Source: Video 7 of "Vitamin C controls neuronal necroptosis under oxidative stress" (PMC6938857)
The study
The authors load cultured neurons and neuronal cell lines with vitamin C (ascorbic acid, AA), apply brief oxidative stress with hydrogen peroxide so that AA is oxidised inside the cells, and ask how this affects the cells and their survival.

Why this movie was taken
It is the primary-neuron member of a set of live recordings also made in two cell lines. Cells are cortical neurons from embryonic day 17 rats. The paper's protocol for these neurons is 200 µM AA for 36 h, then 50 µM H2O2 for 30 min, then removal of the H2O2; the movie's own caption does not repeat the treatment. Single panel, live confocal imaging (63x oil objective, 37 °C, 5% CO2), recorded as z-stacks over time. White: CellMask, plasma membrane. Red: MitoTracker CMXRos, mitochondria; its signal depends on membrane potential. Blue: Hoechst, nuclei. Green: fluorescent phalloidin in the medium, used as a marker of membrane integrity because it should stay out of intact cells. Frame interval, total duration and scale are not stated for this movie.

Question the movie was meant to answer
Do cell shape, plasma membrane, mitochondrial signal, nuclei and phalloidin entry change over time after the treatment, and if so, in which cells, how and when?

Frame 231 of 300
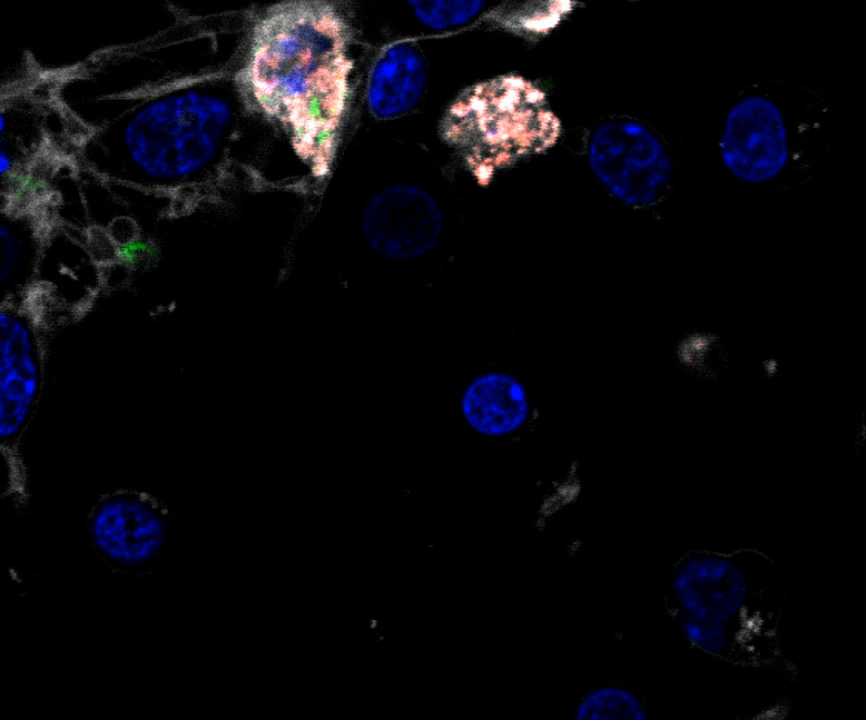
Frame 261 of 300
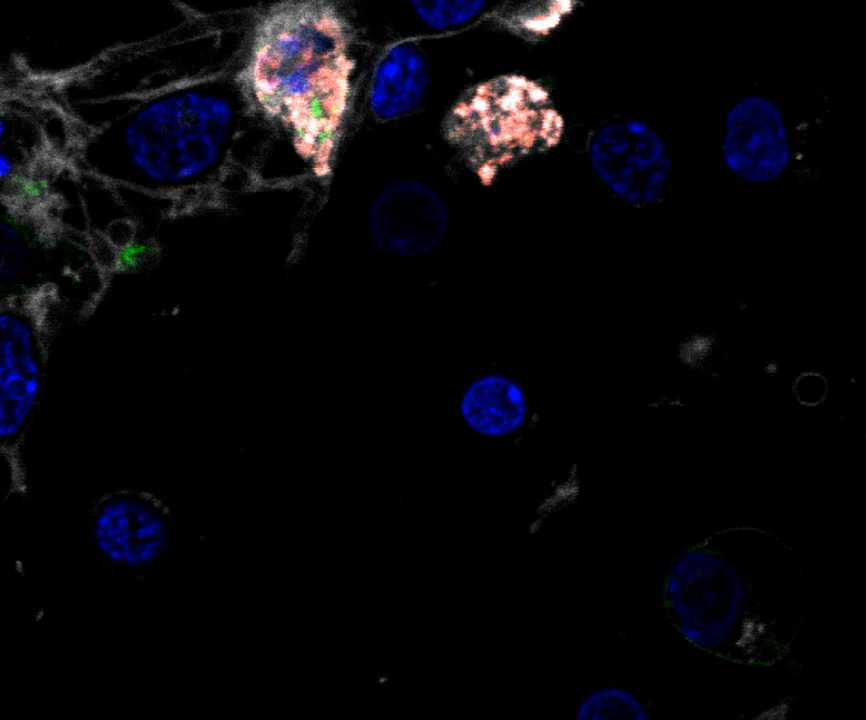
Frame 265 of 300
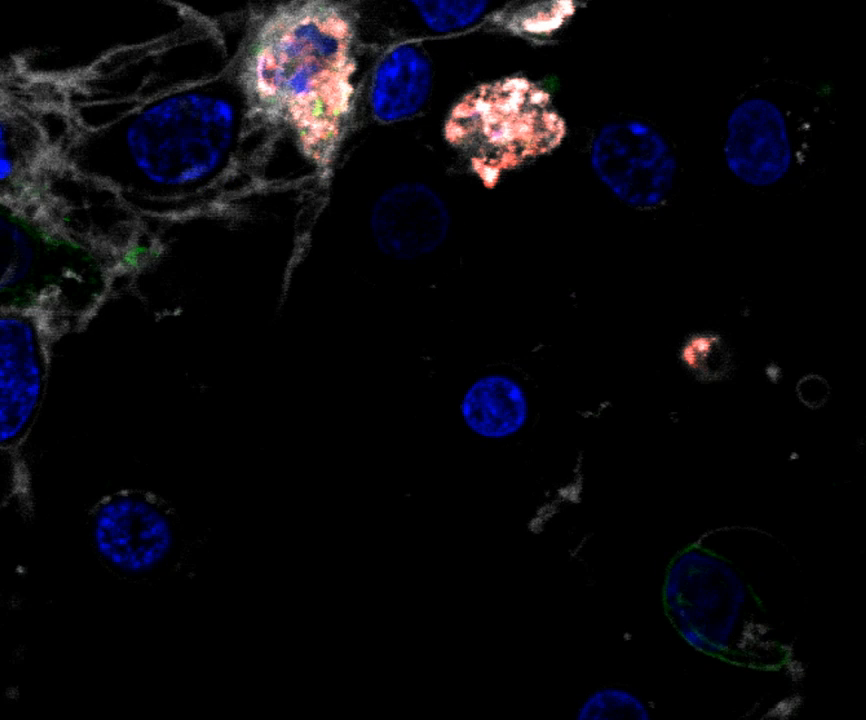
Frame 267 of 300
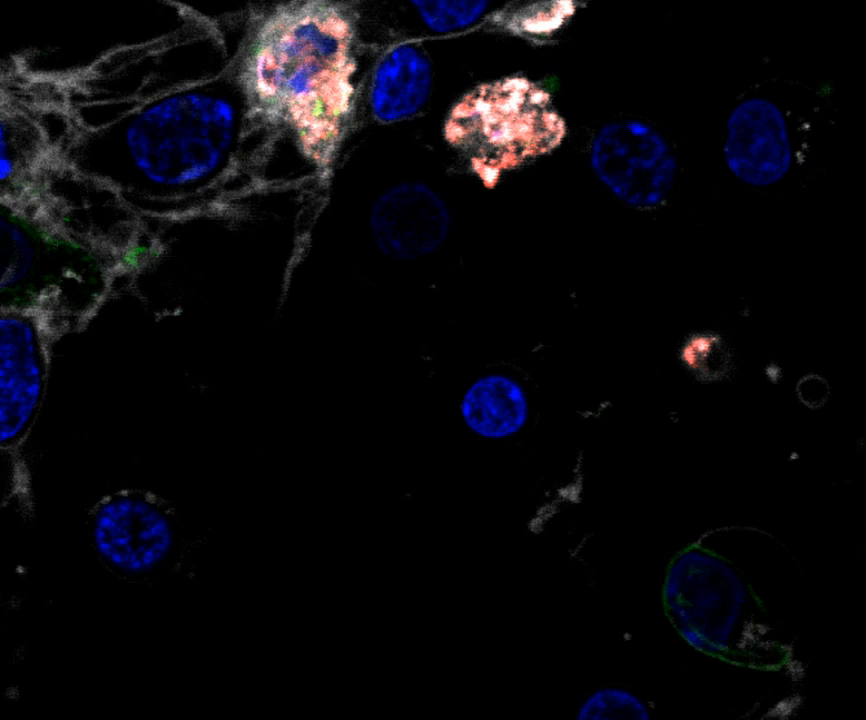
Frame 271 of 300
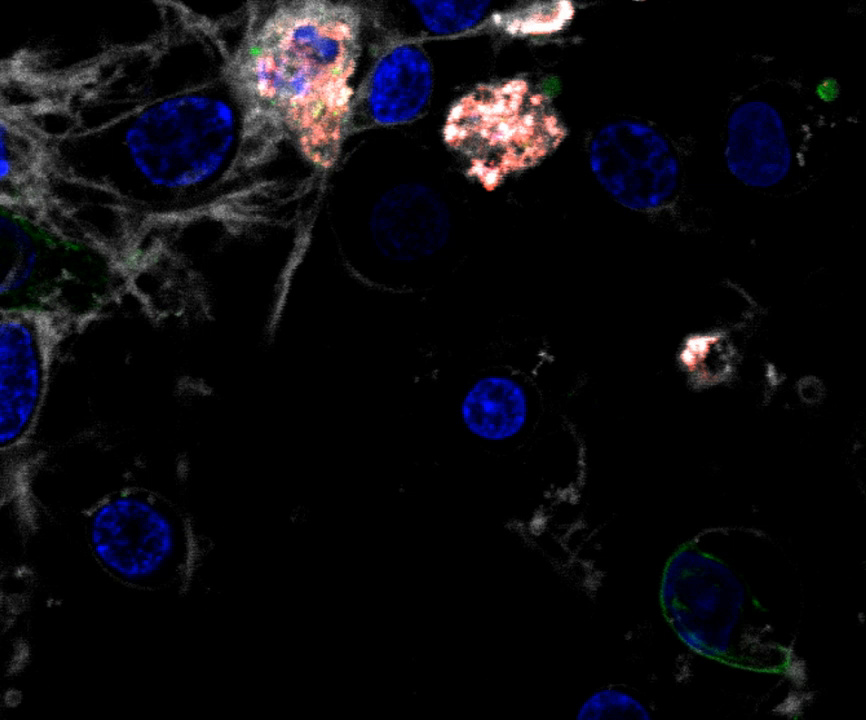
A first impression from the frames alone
Membrane lifts off an actin cortex that stays behind and is labelled only after the bulge has formed. A clear, thin-walled CellMask bulge forms from about 211 and is wide by 251 with almost no phalloidin. Phalloidin then labels the old soma border as a sharp line (265-297), runs between nucleus and bulge, and barely marks the bulge wall. Established: blebs form when membrane detaches from cortex, and small blebs often rebuild a cortex and retract. Here the bulge neither retracts nor gains visible phalloidin signal, suggesting a terminal detachment without cortex repair. The strongest label lies away from the bulge, so the leak need not be at the stretched membrane.

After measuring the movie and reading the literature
Dying neuron's membrane balloons away, leaving actin behind
In one dying neuron the outer membrane balloons off the side of the cell body, and when an actin dye later leaks in it marks the cell body's edge and not the balloon wall; four cells of two neuronal lines share that unlabelled wall, but not always the order of events.

What cannot be tested here comes first: actin before dye entry, the missing z-planes, untreated or MLKL-null controls, and the site of the leak. The claim is therefore limited to what the dye shows once it is inside.

The tapered neuron behaves as the first reader described (one cell). Its membrane starts to bow out around frame 193-199 and grows smoothly from 40 to 95 px from the soma centre, then plateaus without retracting. Phalloidin is absent through 247, barely detectable at 253 and strong by 265. It labels the soma rim and a line between nucleus and balloon; the CellMask-positive wall reads 0.0 in 16 of 16 re-found positions over frames 271-295. The bright parts of that line lie a median 1.2 px from the pre-bulge border, though the line is partly displaced and has a gap.

Across this movie and two cell lines I measured five balloon cells: one neuron, two N2a, two HN33.11. The wall carries no phalloidin above lumen level in 5 of 5, with one N2a ray of 12 an exception at one early frame; HN33.11 walls are weakly green, like their lumens. Since dye plainly reaches those lumens, blocked access does not explain the unlabelled wall there. A distinct actin line spans the base in only 3 of 5, and in N2a it fills in or brightens late. Bulge clearly before dye holds in only 2 of 5; dye comes first in one N2a cell and coincides in two cells. Most N2a cells label without a large balloon at all.

The best explanation is a large necrotic bleb, membrane parting from or herniating through the cortex without visible repair. The gap makes tearing as plausible as clean peeling. That the line is the original cortex, that osmotic pressure drives it, and that it is terminal are inferences; remodelled actin remains a live rival.

This is largely expected. Blebs begin without F-actin and normally rebuild a cortex, and injured cortical neurons are already said to bleb by losing bilayer-cytoskeleton attachment. The paper reports bubbles and phalloidin entry; Fig. 5D shows this neuron's green rim and Fig. 5C an HN33.11 cell with green body and faint balloon, but the passages I read do not discuss the cortex. Fig. 1 shows bubbles without actin label. What remains is a new case of a known kind; a live actin reporter in 3D would decide between retained and remodelled cortex.

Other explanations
(1) Cortex rupture with herniation rather than peeling, about 40% as the detailed mode: for, gap with curled ends, open cytoplasm-filled base in N2a A, no distinct line in HN33.11 upper-right; against, continuous line in HN33.11 lower-left. A review says the modes are hard to separate and can combine. (2) The line is a newly condensed or retracted actin boundary, not the old cortex, about 25%: for, late straight chords in N2a; against, 1.2 px median to the old border in the neuron and base line at y 397-401 versus old membrane 402-403 in HN33.11 lower-left, both single cells. (3) Separate overlying cell or vesicle, about 3%: contour deforms continuously, but no z data. (4) Thin wall cortex below detection, about 15%: CellMask is also faint on the wall; in HN33.11 dye reaches the lumen (up to 5.9) yet the wall is not above it, which argues against an access block there; in the neuron and N2a the lumen shows no or almost no dye, so access there is not independently proven. (5) Overlay, compression or display artefact, under 3%: grey subtracted, and repeated in two other movies.

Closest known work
Nearest opened: PMC3758302, injured cortical neurons; it describes pathological blebbing as dissociation of the bilayer from its spectrin-actomyosin matrix. Same cell type and concept; differs in stimulus (excitotoxic) and readout (AFM). Also opened: PMC3989058 (review): blebs start without F-actin by detachment or cortex rupture, then reassemble a cortex that can drive retraction; living migrating cells. Left as new: only a direct picture, after vitamin C oxidation, of a lasting balloon with unlabelled wall over a labelled body (5 cells). Abstracts only, not opened: PMC4632591, PMC3513597, PMC5752838, PMC6551822, PMC6056535. Eight title/abstract searches returned no description of this phalloidin pattern in necroptotic neurons; that is weak evidence of absence.

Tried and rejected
Universal order 'bulge first, dye later': rejected, 2 of 5 (neuron; HN33.11 upper-right, bulge by 350, clear dye at 366 though 20 px already at 356). N2a A dye 288 to 1243 px over frames 83-98, distinct balloon about 125-150; N2a B both about 143-200; HN33.11 lower-left both between 346 and 356. Ballooning and dye entry are also separable: most N2a cells and one left-edge neuron label without a large side balloon, and other neurons show halos or balloons that never label. Growth stops at dye entry: rejected by N2a A. Base line in every cell: rejected, 3 of 5. Wall exactly zero everywhere: rejected; one N2a A ray reads 8.9 at frame 203 and HN33.11 walls read 0.3-8.1. Separate vesicle: disfavoured by continuous growth. Drift faking the overlap: local shift (0,1) px with residual 2.8 px, but field drift and cell expansion were real. N2a outer-radius traces are noisy and B's ray catches neighbours; HN33.11 upper-right balloon is cut by the frame edge and some of its wall rays land close to its origin.

